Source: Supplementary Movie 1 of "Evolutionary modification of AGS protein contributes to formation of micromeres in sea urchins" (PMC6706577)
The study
The authors ask what part the polarity protein AGS (Activator of G-protein Signaling) plays in early cleavage of echinoderm embryos. In normal sea urchins, the cells at the vegetal pole divide unequally between the 8- and 16-cell stages, giving small cells called micromeres. The authors knock AGS down, overexpress it, and compare species.

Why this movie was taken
It belongs to the overexpression experiments. A live sea urchin embryo (Strongylocentrotus purpuratus by the methods) overexpresses AGS; green is the AGS protein, evidently a GFP fusion made from mRNA injected at the one-cell stage. There is no other colour and no control panel. The supplement gives the 8-16 cell stage and one image every 15 s for 10 min; the file has only 28 frames and the methods give 30-s intervals for live imaging, so the exact timing is unsure. No clock is printed and the embryo's orientation is not marked. Printed scale bar 10 µm.

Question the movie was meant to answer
Where is the AGS signal in the cells over time, and how do the cells divide, including the relative sizes of the daughters, when AGS is overexpressed?

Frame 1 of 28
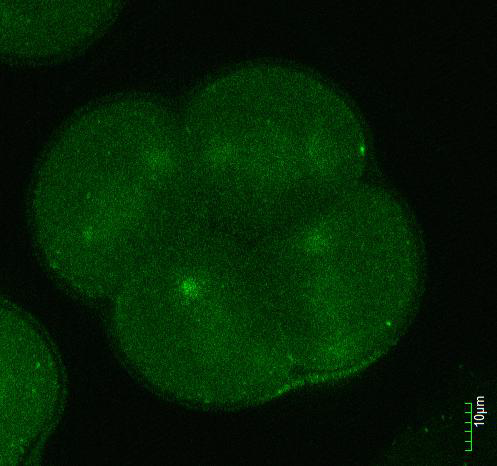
This is a sea urchin embryo in early cleavage, when blastomeres divide quickly with almost no growth. Normally the four vegetal cells of the 8-cell embryo place their spindles off-centre, against the vegetal cortex, and so pinch off small micromeres, which later form the skeleton and organise neighbouring tissue. AGS is the Pins/LGN-type adaptor. In other animals, its relatives bind membrane-anchored Gαi at one end and NuMA at the other, recruiting dynein to pull on astral microtubules and draw a spindle pole toward the cortex; in sea urchins AGS is reported to recruit spindles to the vegetal cortex (PMC9380389). The experiment asks whether excess AGS stays localised, and whether it changes where spindles sit and how unequally cells divide.

Four large, similar blastomeres lie in this optical section, with the rest of the embryo out of focus. AGS-GFP fills their cytoplasm, as expected from excess protein, but also gathers in two soft foci per cell, 21-24 µm apart, joined by a hazy band. These are probably spindle poles and spindles, so all four cells are in mitosis; no furrow has cut in. The spindles of the lower and right cells both point toward the margin where these two cells meet, while those of the left and upper cells lie more across that direction. That is the geometry of a side view with the lower and right cells vegetal, although no marker proves it. AGS forms no broad cortical cap, but signal lines that same margin, which could be vegetal cortex or the overlying layer.

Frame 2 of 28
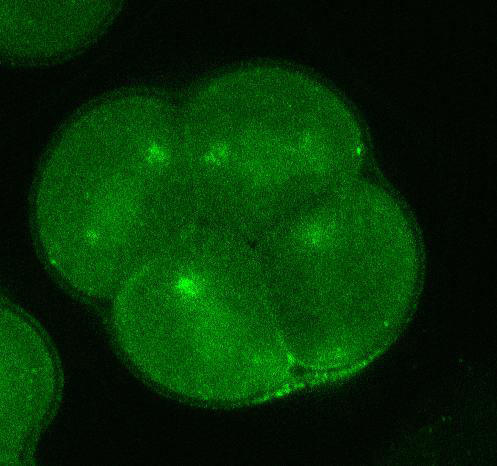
The blastomeres are still in mitosis, with spindles already assembled and essentially unchanged. A hazy band of AGS-GFP joins the two foci in the left, upper and lower cells, most clearly in the lower cell, where it runs from the strong inner focus toward the faint outer one. These bands stand out from the cytoplasm as much as before, so AGS is not newly spreading along the spindle; it may bind NuMA-like partners on microtubules, or soluble protein may simply fill the yolk-poor spindle region. The right cell's band is fainter here, probably because its spindle lies slightly out of the plane.

The poles keep almost the same positions and spacing, so the spindles have neither visibly elongated nor moved toward a cortex, and no furrow has started. The whole field brightens, neighbouring embryos included, so the stronger signal need not mean AGS has accumulated. AGS also shows at the outer end of the contact between the lower and right cells, and much more faintly along other cell edges, but still forms no broad cortical cap.

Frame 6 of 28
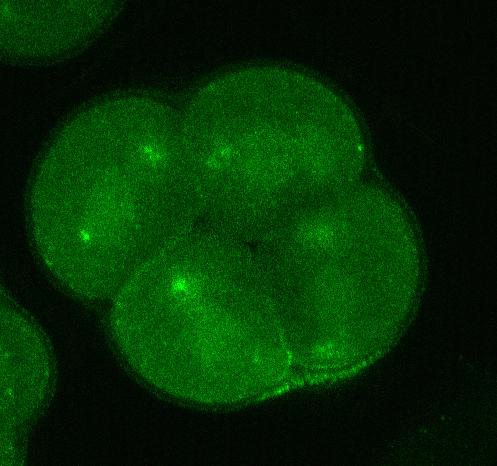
The blastomeres remain in mitosis, probably around metaphase. The right cell's spindle band is again as clear as the others, linking its inner focus to one near the outer edge, so all four cells hold a steady spindle with poles about 20-25 µm apart. In the left cell, the pole farther from the upper cell has become a compact, brighter point while keeping its distance from its partner. That could be tighter AGS clustering at the centrosome or simply the pole coming into focus. The upper cell's outer pole has faded into haze, probably for the same reason in reverse.

The left and lower cells shift together by about a micron, which looks like drift, and no furrow has formed. The right cell's outer pole lies only about 3 µm from its own edge, facing the AGS-rich rim, while its inner pole keeps roughly twice that distance or more from the inner edge. Cortical pulling could produce that offset, but it was already present, and the brightest rim signal is separated from this cell's edge by a thin gap, so it may belong to the overlying layer or to cells out of focus.

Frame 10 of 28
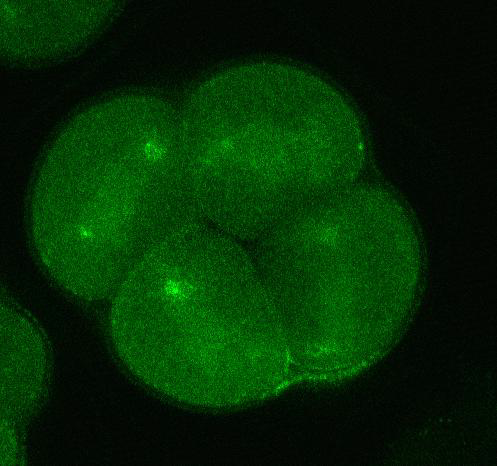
The blastomeres are still in mitosis and appear to round away from one another. Their inner edges become clear, and the narrow space at the embryo's centre, the early cleavage cavity, widens between the lower, upper and right cells. Rising cortical tension and weak contacts during mitosis could cause this, although a small focal shift could also expose the space.

AGS-GFP stays concentrated at compact spindle poles: the lower cell's inner pole and both left-cell poles remain about twice as bright as the cytoplasm around them and do not spread. The pole spacing is also unchanged in the left and right cells, and no furrow has appeared, so the cells still look metaphase-like, with no sign of anaphase elongation. The band along the lower cell's spindle weakens, perhaps because that spindle tilts out of the plane.

The upper cell keeps one small AGS-rich spot at its outer edge, but no cell has built a broad cortical cap.

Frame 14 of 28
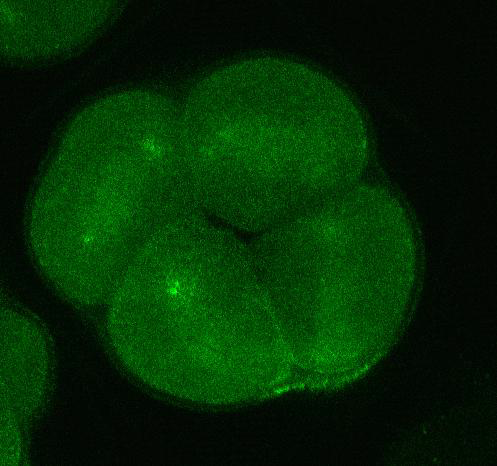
The left blastomere may be starting to prepare for cleavage: its outer edge flattens midway between its two AGS-marked poles, where a furrow would be expected, although no clear indentation cuts in yet. Its poles have separated by less than a micron, so a furrow here would lie roughly midway between them, but daughter sizes cannot yet be judged.

The right cell's outer pole loses its sharp AGS band and becomes a diffuse patch beside the cortex, while its inner pole stays compact. Centrosomal material dispersing late in mitosis could do this, as could the pole tilting out of focus. The distance between these poles may have begun to grow, from about 25 to 27 µm, but the outer one is hard to place. The lower cell's inner pole remains compact, whereas the left cell's poles start to dim relative to their surroundings, so the left cell is probably slightly ahead.

AGS-GFP shows as a thin line farther along the lower cell's contact with the right cell. This suggests some membrane or cortical association, perhaps through Gαi, but it is faint and partly focus-dependent, and still not a broad cap. The central cavity stays open.

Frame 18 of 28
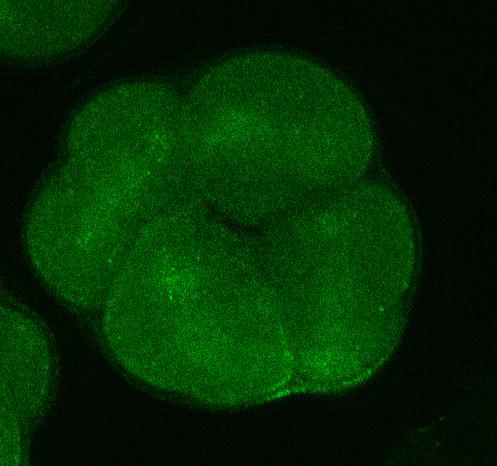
The left blastomere has entered cytokinesis: a furrow cuts in from its free outer edge, where that edge had flattened, and deepens steadily between its two AGS-marked poles. The right cell follows with a shallow notch in its outer edge, also about midway between its poles, and the lower cell's free edge begins to flatten. Signals from the spindle asters and midzone normally activate RhoA and actomyosin there, so furrow position follows the spindle. The left cell's upper lobe looks somewhat smaller, but neither lobe is micromere-like in this section; final sizes need complete cleavage and other planes.

The spindles now elongate as in anaphase. The left cell's poles move from about 24 to 26 µm apart and the right cell's from about 27 to 30 µm. In the right cell the outer pole spreads into a broad AGS patch against the vegetal-side cortex, while the inner pole stays small. At the lower cell's inner pole and both left-cell poles, AGS loosens from compact spots into grainy patches, from roughly twice to one and a half times the surrounding level. Centrosomes expanding and shedding material in anaphase would explain this, although focus may contribute. AGS is not visibly enriched at the furrows, and its edge signal near the lower-right contact persists.

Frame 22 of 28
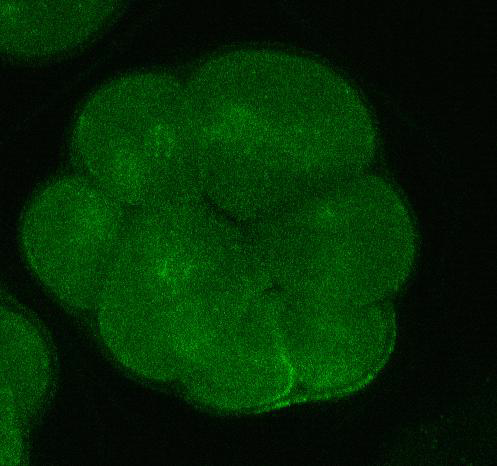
Cytokinesis spreads through the embryo. The left blastomere's furrow passes through this section, and its daughters round up at similar sizes, so the smaller upper lobe I noted was probably transient. The right cell's notch deepens and the lower cell now furrows from its free edge; the upper cell has not visibly furrowed. The slight stagger may reflect timing or how the plane cuts each spindle.

The lower and right cells appear to be dividing unequally, with smaller lobes side by side. The right spindle has stretched to about 36 µm; its inner pole stays a small spot, while AGS at its outer pole lies spread along the vegetal-side cortex. The furrow still sits midway between these poles, so the inequality probably comes from the off-centre spindle. AGS along the contact between the two small lobes has become a stronger line than before and continues on the right lobe's outer margin, strengthening the case for local cortical association, probably vegetal. However, the outer line could still include overlying material.

AGS at the left cell's poles disperses, leaving a grainy oval in the upper daughter, and the spindle haze splits into two patches flanking the new boundary, probably spindle remnants or reforming nuclei.

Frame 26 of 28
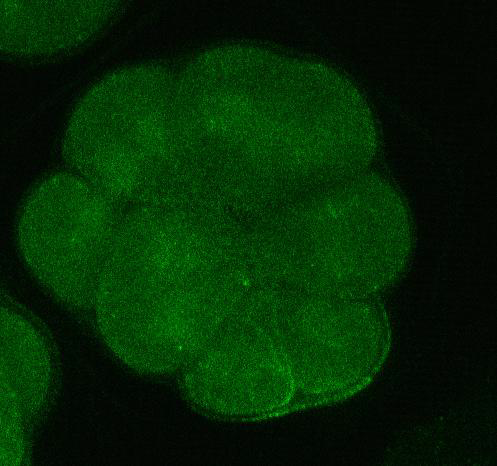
The embryo is completing most of its cleavages, and two of them are unequal, but mildly. The lower cell's furrow has cut inward as a boundary that can be traced toward the embryo's centre, and its smaller daughter has rounded up beside the right cell's smaller daughter. Both are smaller than their sisters in this section, yet each is about 21 µm across, close to the left cell's daughters. If these are the vegetal micromere-forming divisions, as the spindle geometry suggests, the small cells are large for micromeres, which are normally very small beside their macromere sisters (PMC9380389). One plane cannot give volumes. The left cell's daughters remain similar. The upper cell, last to divide, now flattens along its outer edge between its poles, probably the start of a furrow.

AGS-GFP still follows the two small daughters' contact, fitting cortical association there. Along their outer side two lines are again distinct: a weak one on the cells' own edges, and a beaded one outside it that bridges the cleft and so cannot be the cell surface there. It may be the overlying hyaline layer, perhaps with microvillar tips, or out-of-focus membrane.

AGS patches at the left cell's poles fade, consistent with spindle disassembly. The central cavity closes in this section, perhaps as daughters press together again, or through a focal shift.

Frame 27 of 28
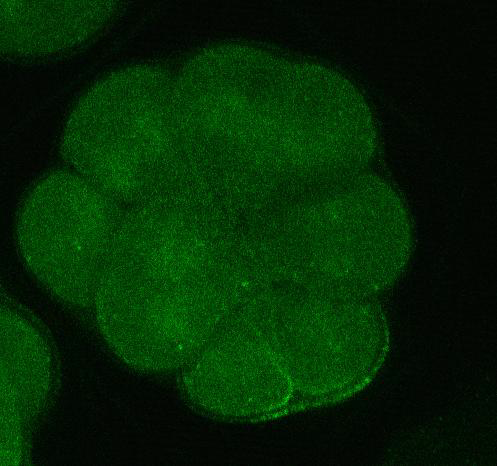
The upper blastomere now appears to enter cytokinesis: its flattened outer edge dips into a shallow notch between two rounding lobes, supporting my earlier reading of a starting furrow. The notch lies near the middle of its free edge, as a roughly centred spindle would predict, but daughter sizes cannot be judged yet.

The lower and right cells change little in this single interval. The boundaries between their small and large daughters keep the course they already had, so division is probably close to complete in this plane. The size differences persist: in section the lower cell's small daughter covers a little over two fifths of its sister's area, and the right cell's about three fifths.

AGS-GFP still lines the small daughters' shared contact but does not clearly mark the new cleavage boundaries, so its strong edge enrichment is local rather than a general feature of new membrane. The larger lower daughter keeps two diffuse AGS patches, probably a spindle-pole remnant and a spindle remnant or reforming nucleus.

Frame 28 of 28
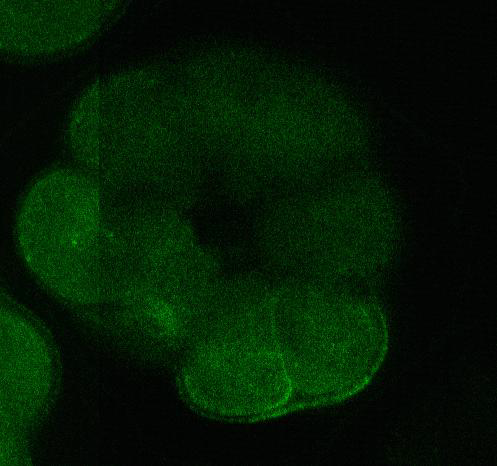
Most of this abrupt change is a shift in focal plane, not cell behaviour. A straight seam crosses the left cells: the strip beyond it still shows the previous plane, so the left cell's lower daughter stays sharp only because it was scanned before the shift, while the other larger blastomeres dim. The dark central cavity reappears at once, so its earlier widening and narrowing may also have been focal, and the upper cell's furrow can no longer be followed.

The two small daughters stay bright and crisply outlined on the shifted side of the seam while their sisters blur, so they probably extend farther into this plane. That could fit small cells budding toward one side of the embryo, or simply a tilted embryo. They remain similar to each other in size and are large for micromeres in section, but their volumes stay unresolved.

AGS-GFP now traces their shared contact and much of the lower cell's small daughter, inside a separate, brighter line that bridges the outer cleft. This strengthens the case for membrane or cortical AGS in that cell; the bridging line is probably overlying material. A diffuse AGS patch in its larger sister may be a spindle-pole remnant. Without a control, AGS's role in the inequality cannot be judged.

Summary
Early blastomeres divide where their spindles lie, so an off-centre spindle yields unequal daughters. Times assume 15 s or 30 s per frame. In frames 1-14 (0 to about 3-6.5 min), four cells held steady mitotic spindles, with AGS-GFP in the cytoplasm, at compact spindle poles and along one part of the embryo's margin. In the lower and right cells, spindles pointed within about 25° of the axis to that margin; in the left and upper cells they lay at about 60° to it. This suggests a side view, with lower and right cells vegetal and left and upper cells animal.

The left cell flattened by frame 14 and was furrowing by frame 18 (4-8.5 min), when the right cell was notched and its spindle was lengthening, from about 25 µm to 36 µm by frame 22. The lower cell furrowed by frame 22 (5-10.5 min), and the upper cell notched by frame 27 (6.5-13 min). Spindle-pole AGS loosened between frames 14 and 18, as spindles elongated. The lower and right cells produced smaller daughters beside the AGS-lined margin. Frame 28 is mainly a mid-scan focal shift.

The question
The movie answers partly. AGS-GFP lies diffusely in the cytoplasm, at probable spindle poles and along spindles from the first frame. It is strongest at the margin and contact where the lower and right cells meet, before any furrow forms (frames 1-6) and around their small daughters later (frames 22-28). That fits vegetal cortex, although one line bridges the cleft and is probably overlying material. Much fainter lines follow other cell edges (frames 2-10), so excess AGS is not confined to the vegetal side, but it does not form equal signal on every cortex.

In section at frame 27, the left cell's daughters are similar (areas within about 25%). The lower cell's small daughter has about 0.43 of its sister's area and the right cell's about 0.61. Both small daughters are about 21 µm across, as large as the left cell's probable mesomeres (21-23 µm), whereas normal micromeres are very small beside their macromere sisters (PMC9380389). So the probable vegetal divisions look unequal but less so than normal, in line with the supplement's description of more symmetric vegetal division. The upper cell's outcome is unseen. Volumes, and the proof that overexpression is the cause, need other planes and controls.

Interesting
1. AGS at the lower cell's inner pole and the left cell's poles drops from about twice to one and a half times the surrounding level between frames 14 and 18, becoming grainy as spindles elongate. It may bind NuMA-like partners at centrosomes and leave as they expand. I am fairly sure of the pattern, but not of the cause. Co-imaging tubulin and a centrosome marker, with GFP alone as control, would test it.

2. In both probable vegetal cells the inner pole is compact while the pole facing the AGS-lined margin is diffuse; in the right cell it spreads into a sheet along the cortex (frames 14-22). Earlier work, not checked here, describes a flattened micromere-side pole, so this feature may survive AGS excess. Confidence is moderate for the right cell and low for the lower, where focus could explain it. Z-stacks with γ-tubulin labelling would test it.

3. The AGS-lined margin precedes cleavage and coincides with where the small daughters form. It could be a cue that captures spindle poles, and excess cytoplasmic AGS might weaken that pull by binding partners away from the cortex, enlarging the small cells. I am fairly sure of the order; the mechanism is a guess. A membrane marker would place AGS, spindle positions against uninjected siblings would show whether the pull weakens, and locally removing AGS before mitosis would test cause.

